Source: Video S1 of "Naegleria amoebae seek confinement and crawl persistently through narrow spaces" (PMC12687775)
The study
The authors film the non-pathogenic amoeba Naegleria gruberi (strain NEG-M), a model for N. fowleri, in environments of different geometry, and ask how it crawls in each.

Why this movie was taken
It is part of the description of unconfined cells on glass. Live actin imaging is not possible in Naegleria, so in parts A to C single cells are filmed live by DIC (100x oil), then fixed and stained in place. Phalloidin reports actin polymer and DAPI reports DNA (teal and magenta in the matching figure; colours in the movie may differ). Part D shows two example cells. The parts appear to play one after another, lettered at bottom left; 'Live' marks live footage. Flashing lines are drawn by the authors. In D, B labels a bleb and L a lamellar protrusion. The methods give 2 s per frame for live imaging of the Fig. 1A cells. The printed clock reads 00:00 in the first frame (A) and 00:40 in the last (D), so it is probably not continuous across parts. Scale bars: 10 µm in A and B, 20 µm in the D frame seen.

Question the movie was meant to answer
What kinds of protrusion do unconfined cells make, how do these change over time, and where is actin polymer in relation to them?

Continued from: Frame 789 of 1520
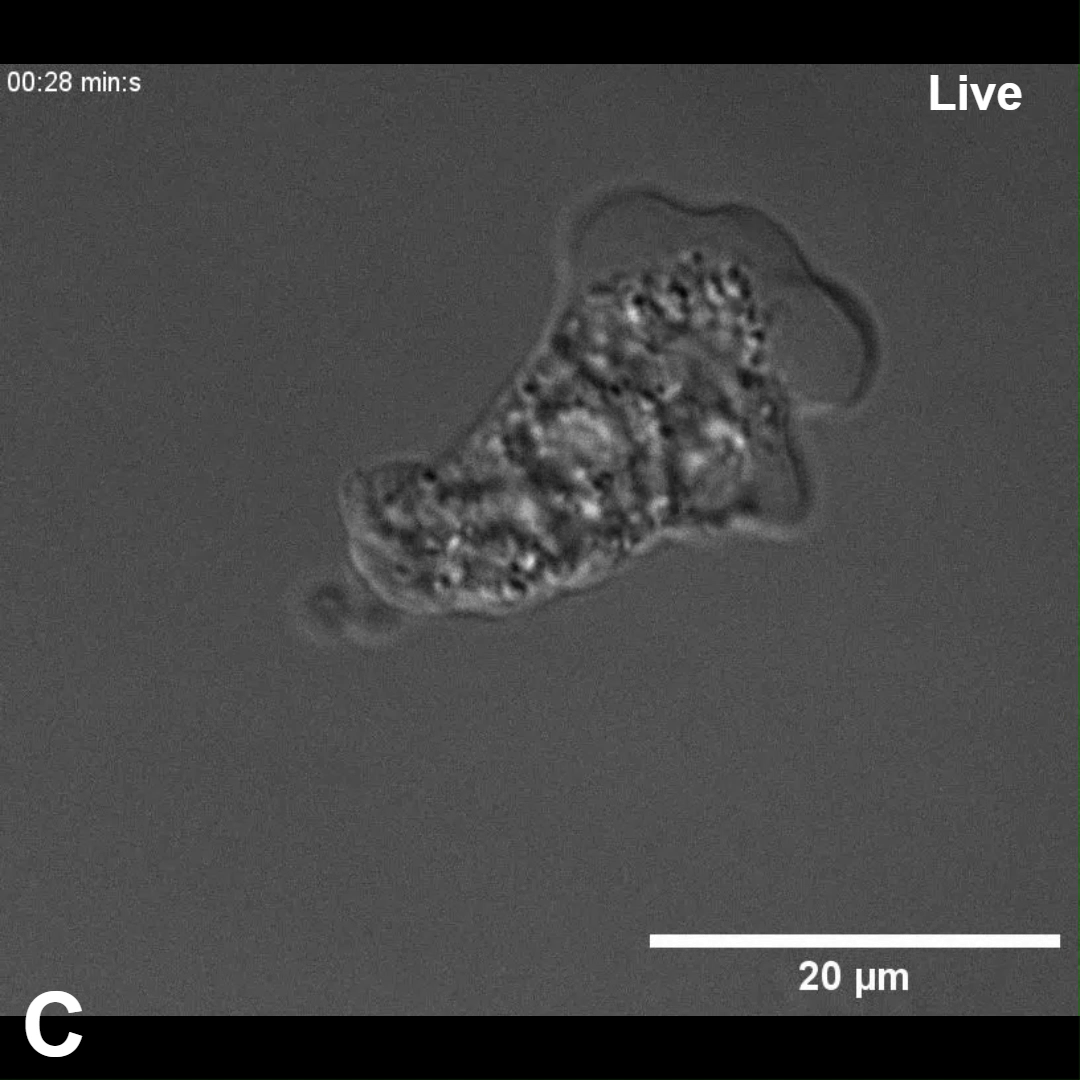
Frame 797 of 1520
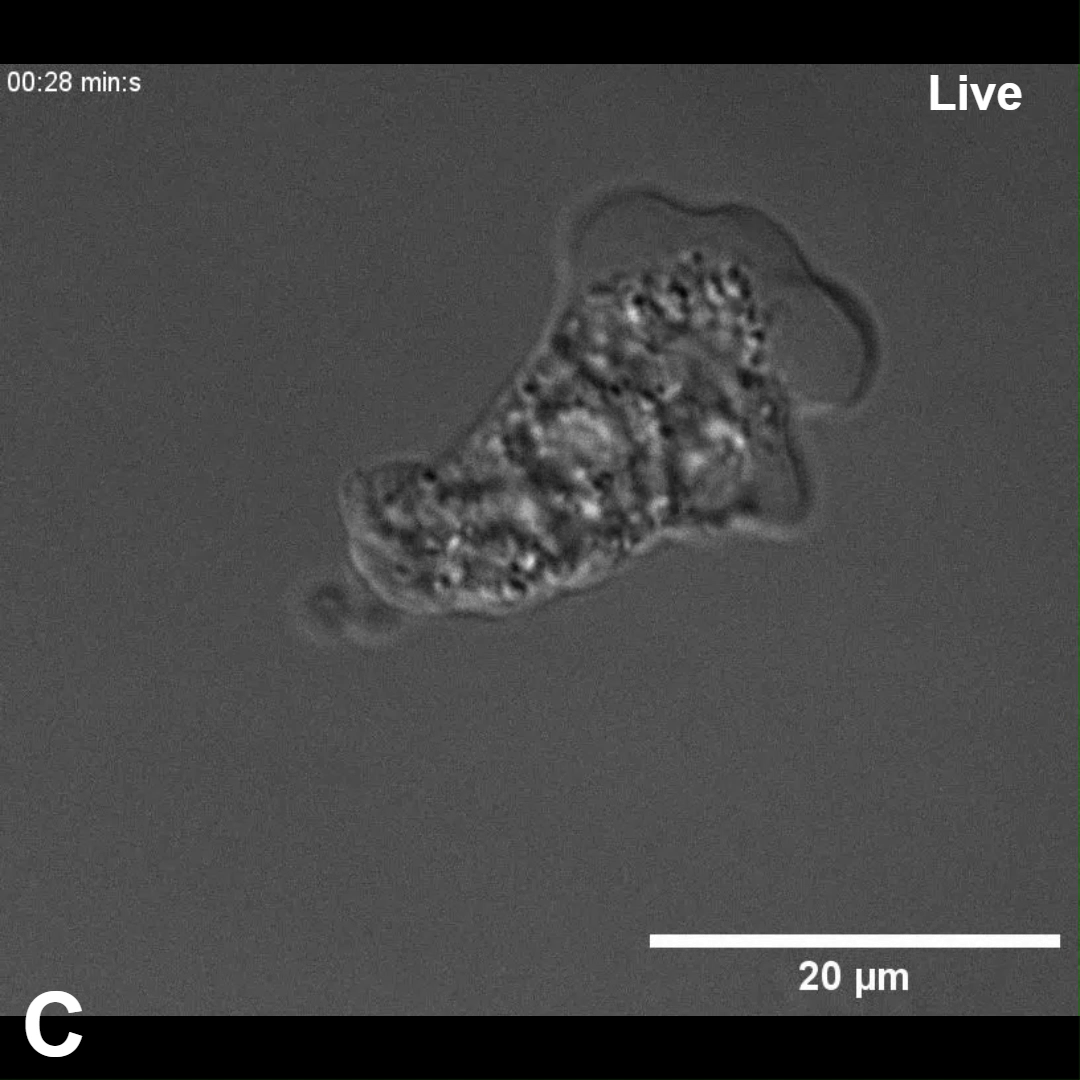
The third amoeba shows no change, and the clock still reads 00:28, so this is the same live moment held on screen rather than further stillness by the cell. It neither supports nor weakens the choice between a pause and early fixation.

The held image probably gives the last live shape to compare with staining. The amoeba still has a scalloped clear front and a rounded clear lobe beside it, both ahead of a sharp granule boundary, with a smaller, more angular clear margin on the adjoining flank. If the rounded lobe is a recent bleb, phalloidin might show an actin arc at its granule boundary and little polymer beyond; a lamella should hold actin throughout. The out-of-focus knobs behind the blunt rear could be small blebs or remnants of the retracted arm, and their actin may help decide.

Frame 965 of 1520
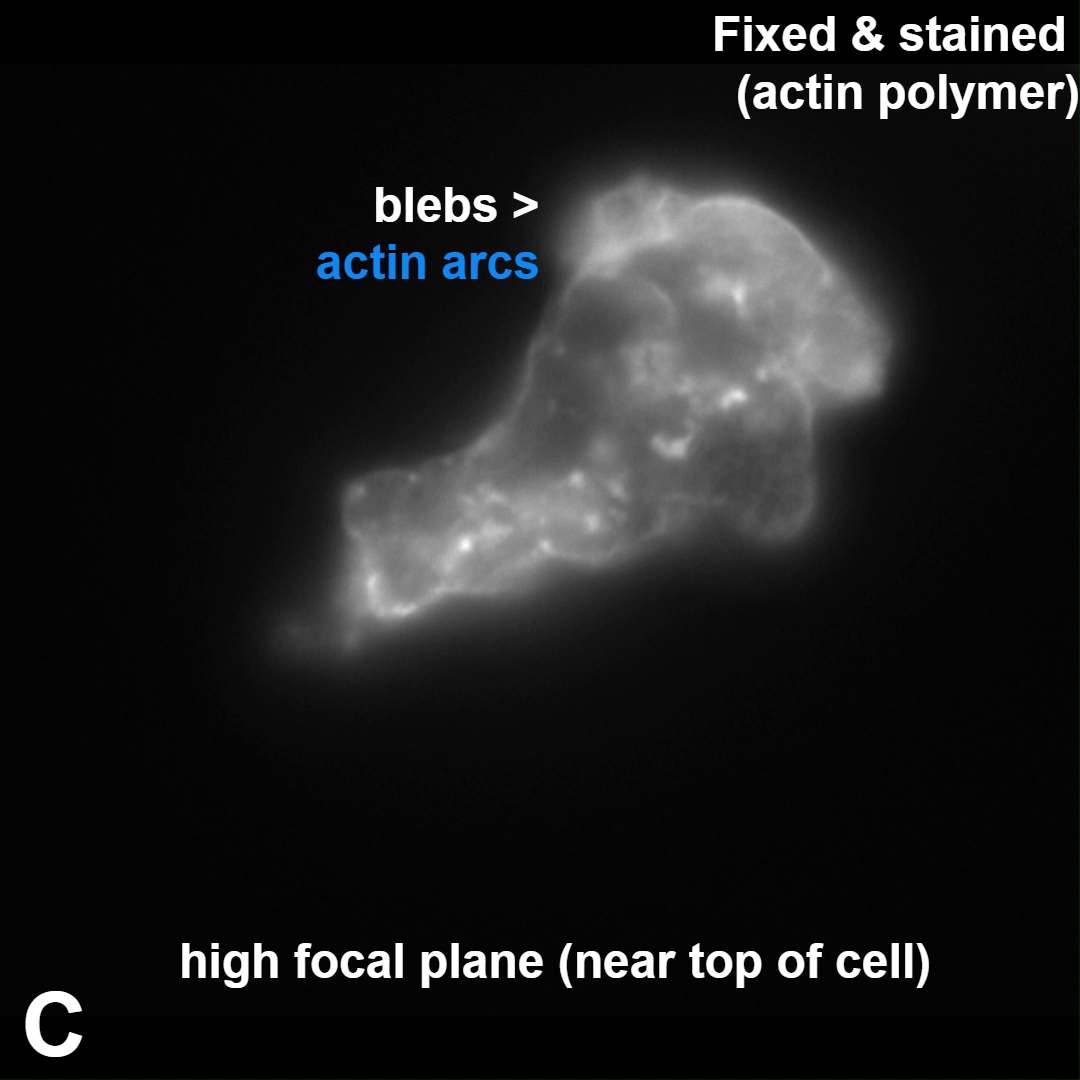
The third amoeba uses both protrusion types in the same front, stacked by height, so I was wrong to suggest only that bleb-like and lamellar phases alternate. Near the glass, phalloidin is strong throughout the front sheet, including the rounded side lobe I thought might be a young bleb; that suits a lamella full of actin meshwork. Near the top of this same fixed cell, the authors label blebs and actin arcs. There, thin actin lines curve around smooth domes and run inside the outline, as rebuilt and abandoned cortex would, although widefield blur and membrane folds complicate individual lines. Probably adhesion favours sheets below, while pressure lifts unattached membrane above.

The adjoining flank lobe has rounded since the live view and shows a thin actin rim around a dim interior, so it is more bleb-like than its angular live margin suggested. The rear knobs contain actin and sharpen near the glass, suggesting attached remnants of the retracted arm. An actin ring in the body may surround an endocytic vacuole.

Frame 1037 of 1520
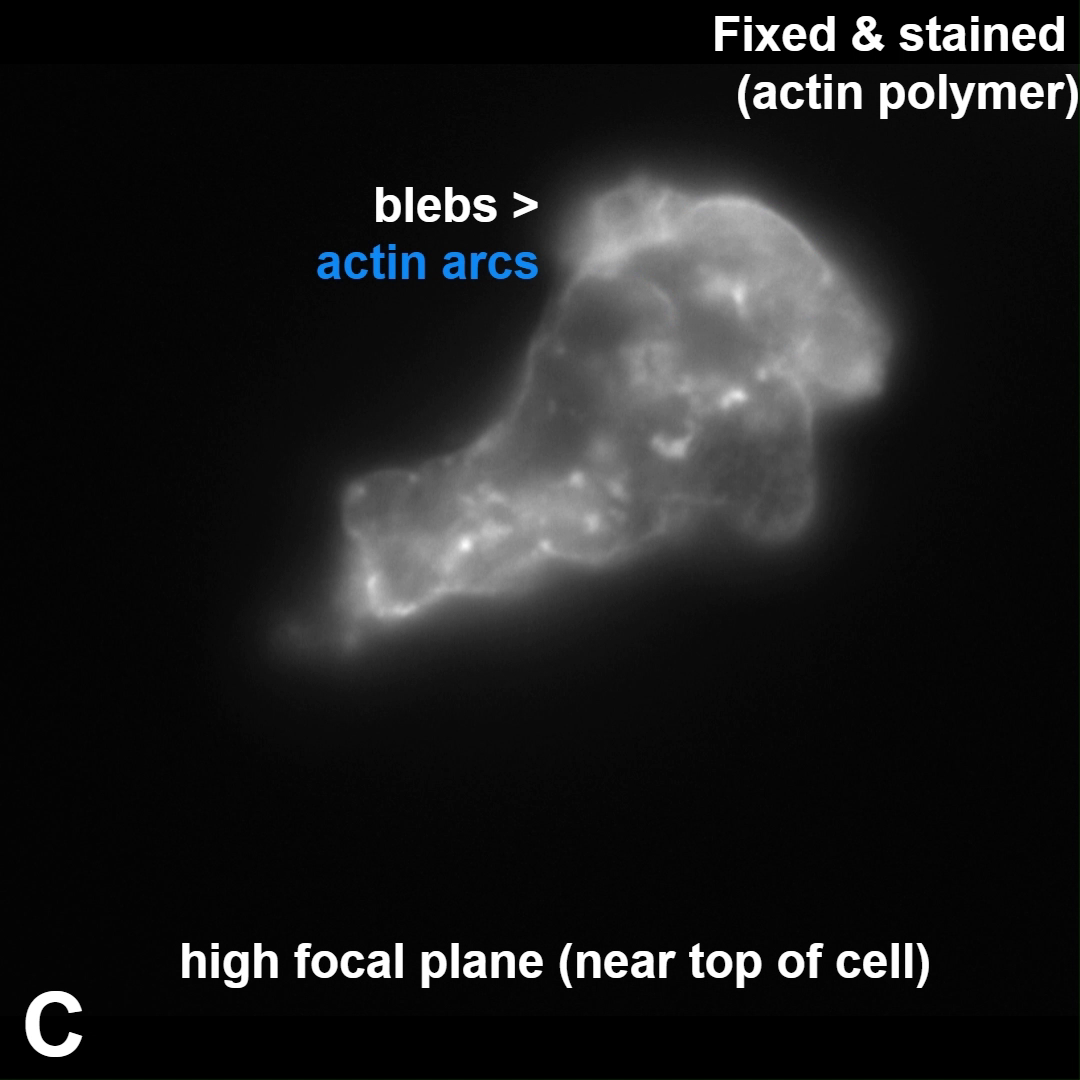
The fixed third amoeba does not change, and the authors' flashing outlines, already shown over this same image, trace actin arcs near its top: one around a small dome toward the body, one along the main frontal dome, and a short segment continuing the outer line after a gap. Both bow toward the front. Nested arcs would fit successive blebs, each leaving or rebuilding a cortex as the front advanced, though one fixed image cannot give their order. The gap could be local cortical breakdown, or cortex leaving the focal plane.

The outer arc is ambiguous. At the apex it nearly follows the cell's edge, as a bleb's rebuilt cortex would, while farther along actin signal lies beyond it, as with an abandoned scar. That outlying signal is blurred, so it may belong to the lower sheet rather than to a newer bleb. The flank lobe carries no traced arc, so its bleb identity rests on its thin rim and dim interior.

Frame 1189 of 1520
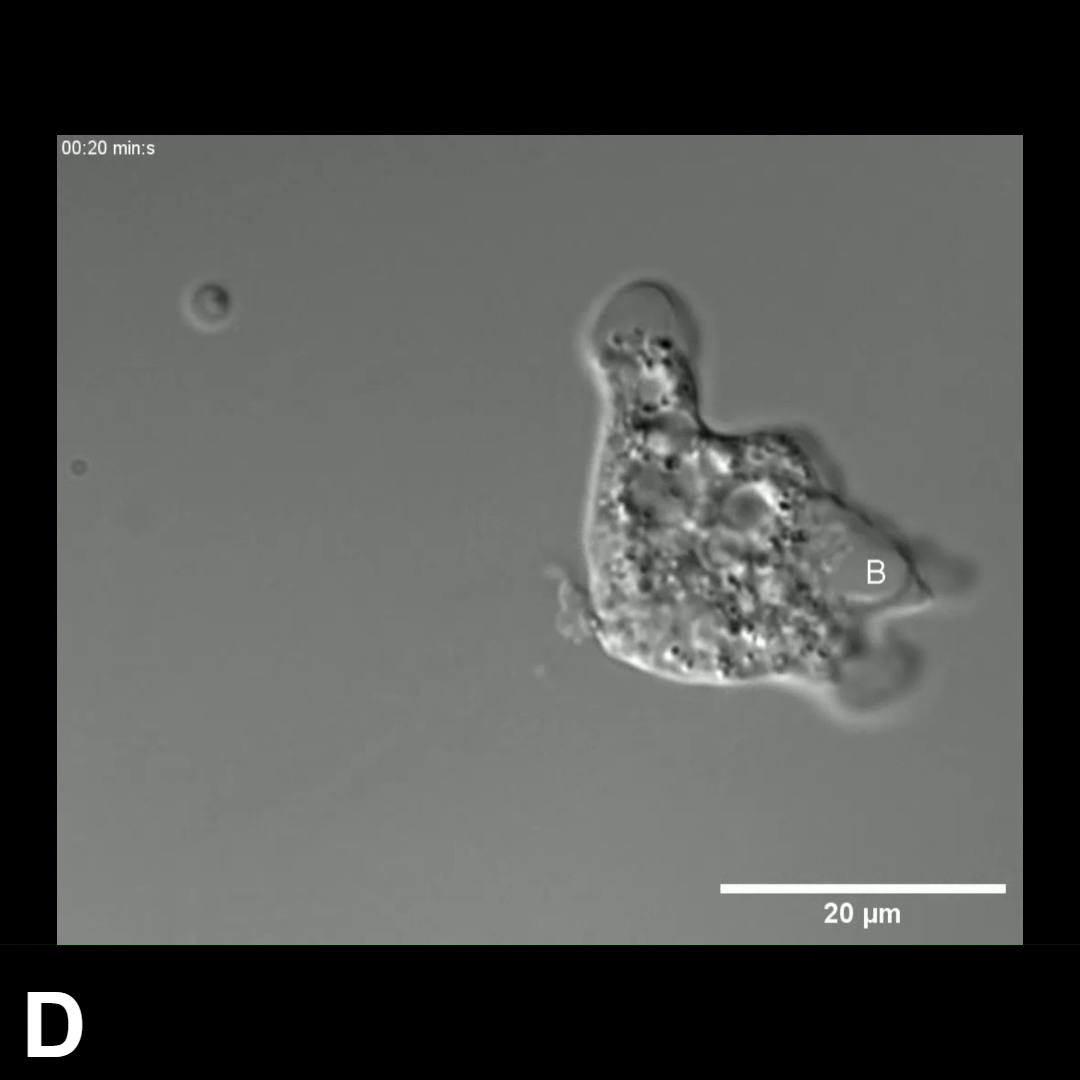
A fourth amoeba, filmed live in part D, runs pressure-driven and sheet-like protrusion side by side. Its rear arm pulls in about 13 µm between 2 and 6 s, then slows, leaving knobs and a probable retraction fibre. During that same retraction the upper margin gains about 5 µm and becomes a smooth dome the authors label a bleb. Rear contraction may have raised the pressure, though one coincidence cannot show cause. Granules fill this dome by 10 s, as expected once an old cortex breaks down. After stalling, the same end advances about 8 µm from 12 to 20 s, becoming a narrow arm with a new clear cap.

The labelled lamella stays angular and folded, yet its edge advances at a steadier 0.8 µm/s or so and splits into two sheets, probably through continuing actin assembly. A second labelled bleb rises at 16 s from the flank just beside the lamella, and granules enter it by 20 s. By then a further smooth, rounded bleb lies inside the outline of the angular sheet, giving live support to my reading that both types can share one front.

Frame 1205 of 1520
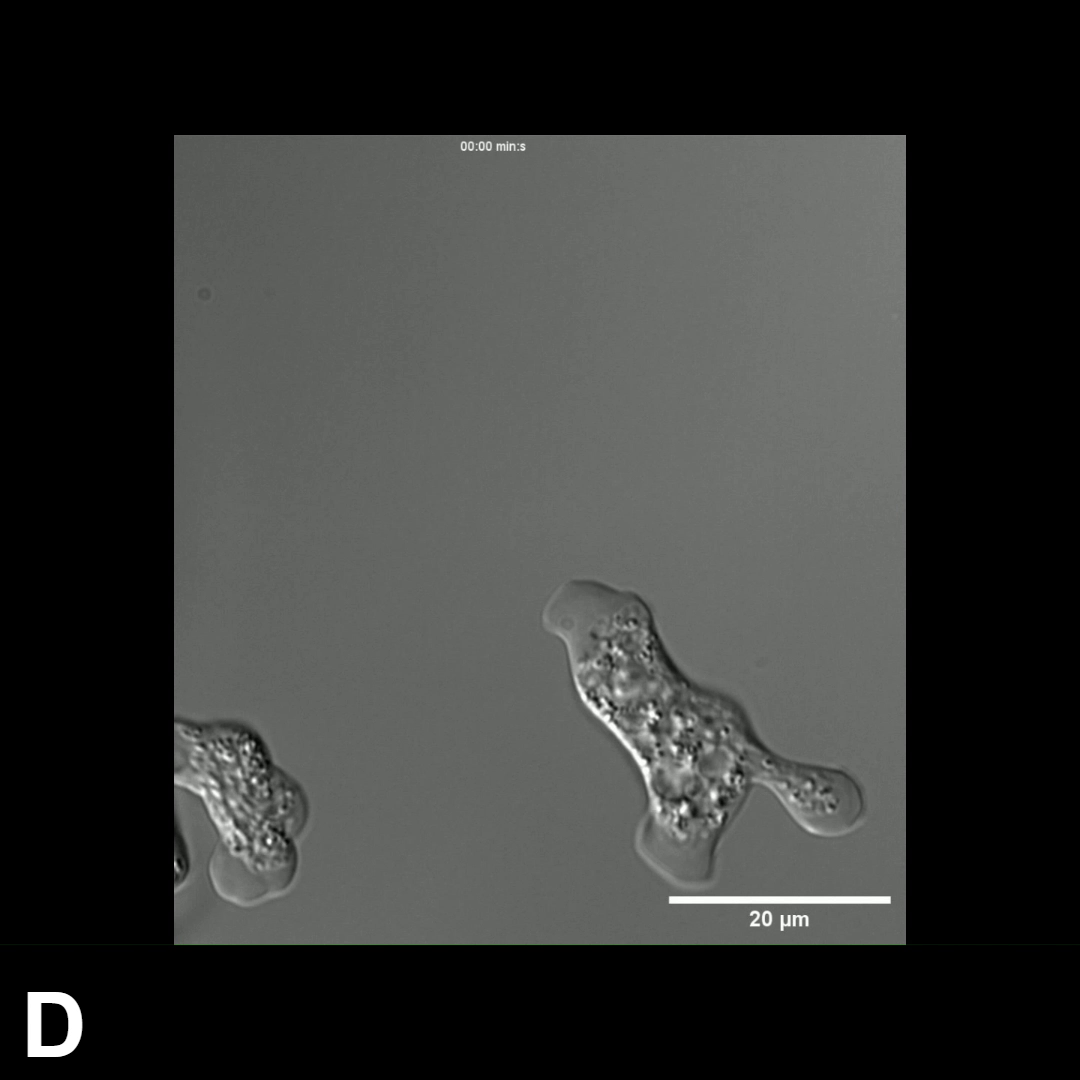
A fifth amoeba, the second example in part D, starts with cytoplasm committed to three protrusions and no obvious single front; the fourth did not change while its last live moment was held. The new cell is about 28 µm long, with clear, organelle-free zones at both ends and a side arm roughly 10 µm long.

The side arm is swollen at its tip but only 2 to 3 µm wide at its neck, with granules already inside the bulb. Pressure could have inflated it through a tight cortical neck, or a contracting cortex could now be draining it, as with the third cell's arm. The lower clear zone has a flattened, angular edge that looks lamellar, while the upper one mixes rounded and straighter margins. A neighbour carries smooth, rounded, possibly bleb-like lobes.

Shape alone cannot classify these protrusions, so growth speed and granule entry are the next tests.

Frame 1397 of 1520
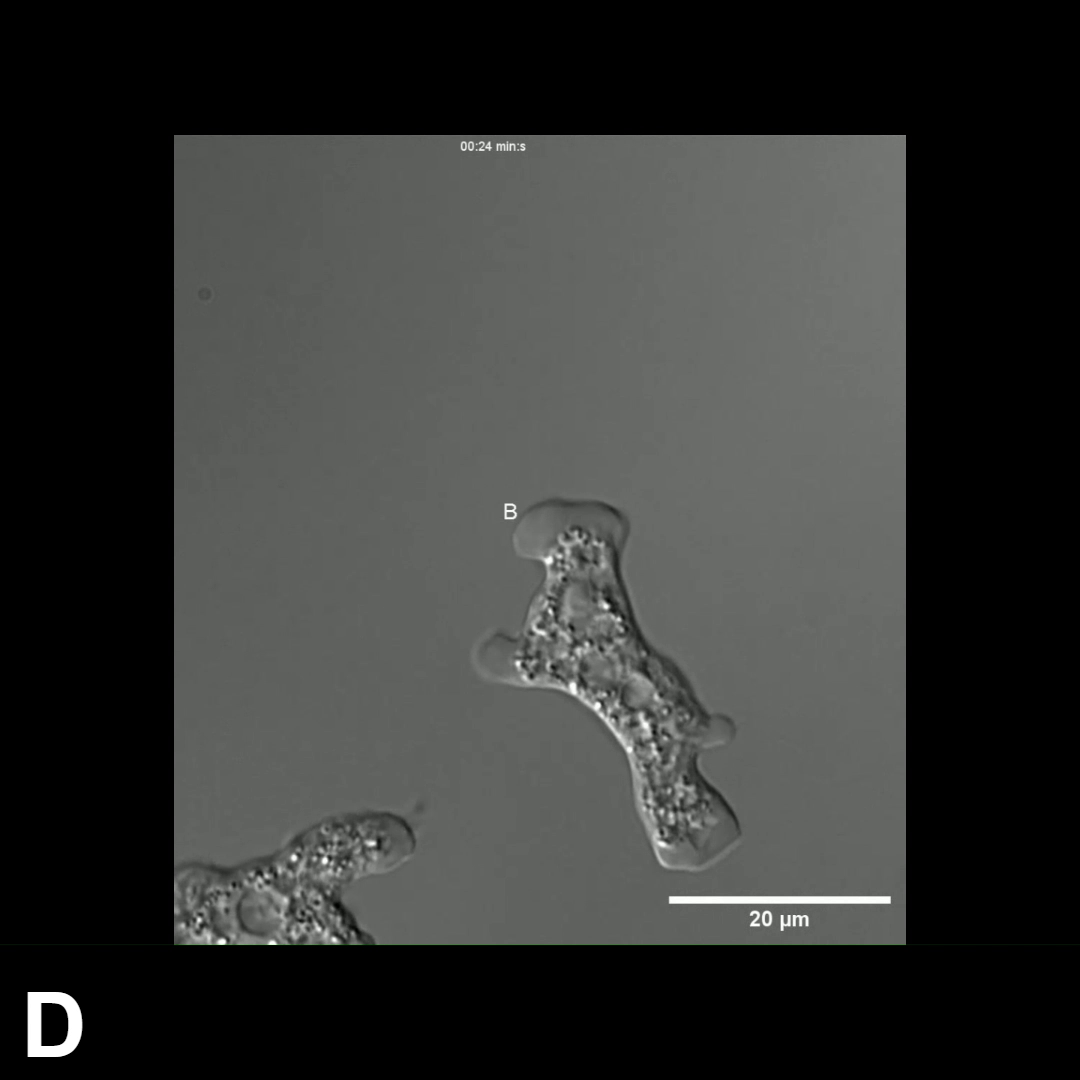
The fifth amoeba settles its side-arm contest by draining that arm into the body, while its upper end turns over bleb-like and sheet-like protrusions. The side arm is not simply shrinking at the start: it lengthens about 2 µm by 12 s, loses its granules by 20 s, then pulls in about 9 µm by 24 s, fastest between 20 and 22 s, leaving a clear knob. Probably its cortex contracted once cytoplasm had left and adhesion was weak, much as in the third cell.

Upstairs, two rounded lobes labelled blebs at 8 and 10 s do not stay blebs. By 12 s clear material spans the gap between them as an angular, pointed sheet, which the authors label a lamella at 14 s, so actin probably assembled in or between the blebs. By 20 to 22 s that sheet breaks up again: one corner rounds into a clear flank knob, and a new lobe at the tip gains about 2 µm by 20 s and widens about 3 µm by 24 s. It is labelled a bleb from 22 s, with granules following into its neck. This widening coincides with the arm's collapse, a second hint, after the fourth cell, that retraction may pressurise the front.

The lower end withdraws, then re-extends with granules inside, so polarity is still unsettled.

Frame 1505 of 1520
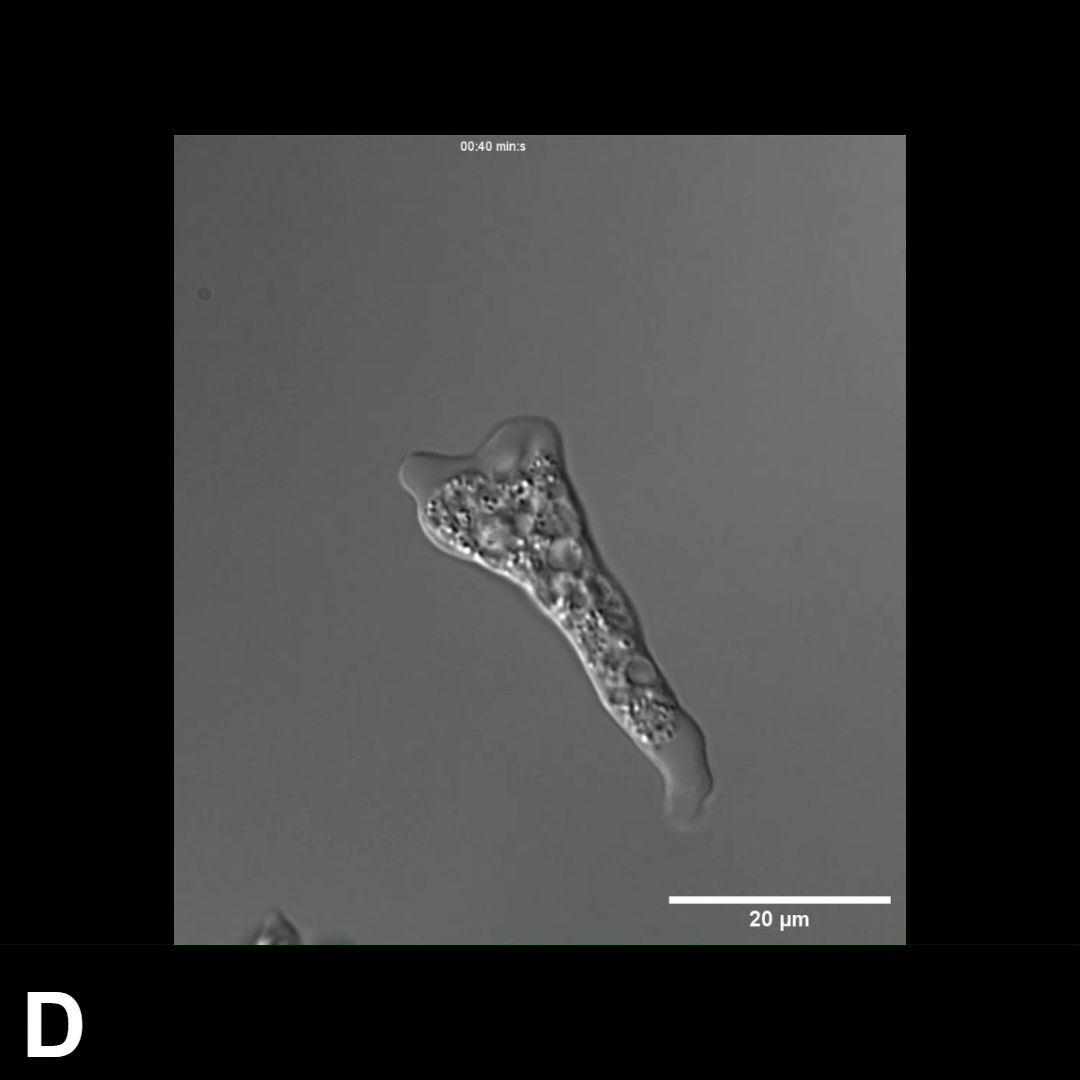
The fifth amoeba settles on its upper end as front, again turning a bleb there into a lamella. The labelled bleb swells sideways by about 3 µm in one 2 s step and 1.5 µm in the next; the clear zone then spreads around the front, is relabelled a lamella at 30 s, and widens at roughly 0.7 µm/s until about 36 s. Rapid inflation followed by slower spreading suggests actin assembly took over, though part D has no stain to show it. By 40 s granules fill much of that sheet, leaving a side knob beside a broader clear dome, so turnover continues.

The side-arm knob is absorbed by 30 s, and the rounded flank lobe below the front by 32 s. The lower end withdraws about 5 µm between 32 and 34 s, then regains some length as a narrow, granule-free process. That emptying suggests a future tail, since the side arm also emptied before collapsing, but its final retraction is not seen. The neighbour's arm retracts quickly too, leaving a thread, probably a retraction fibre.

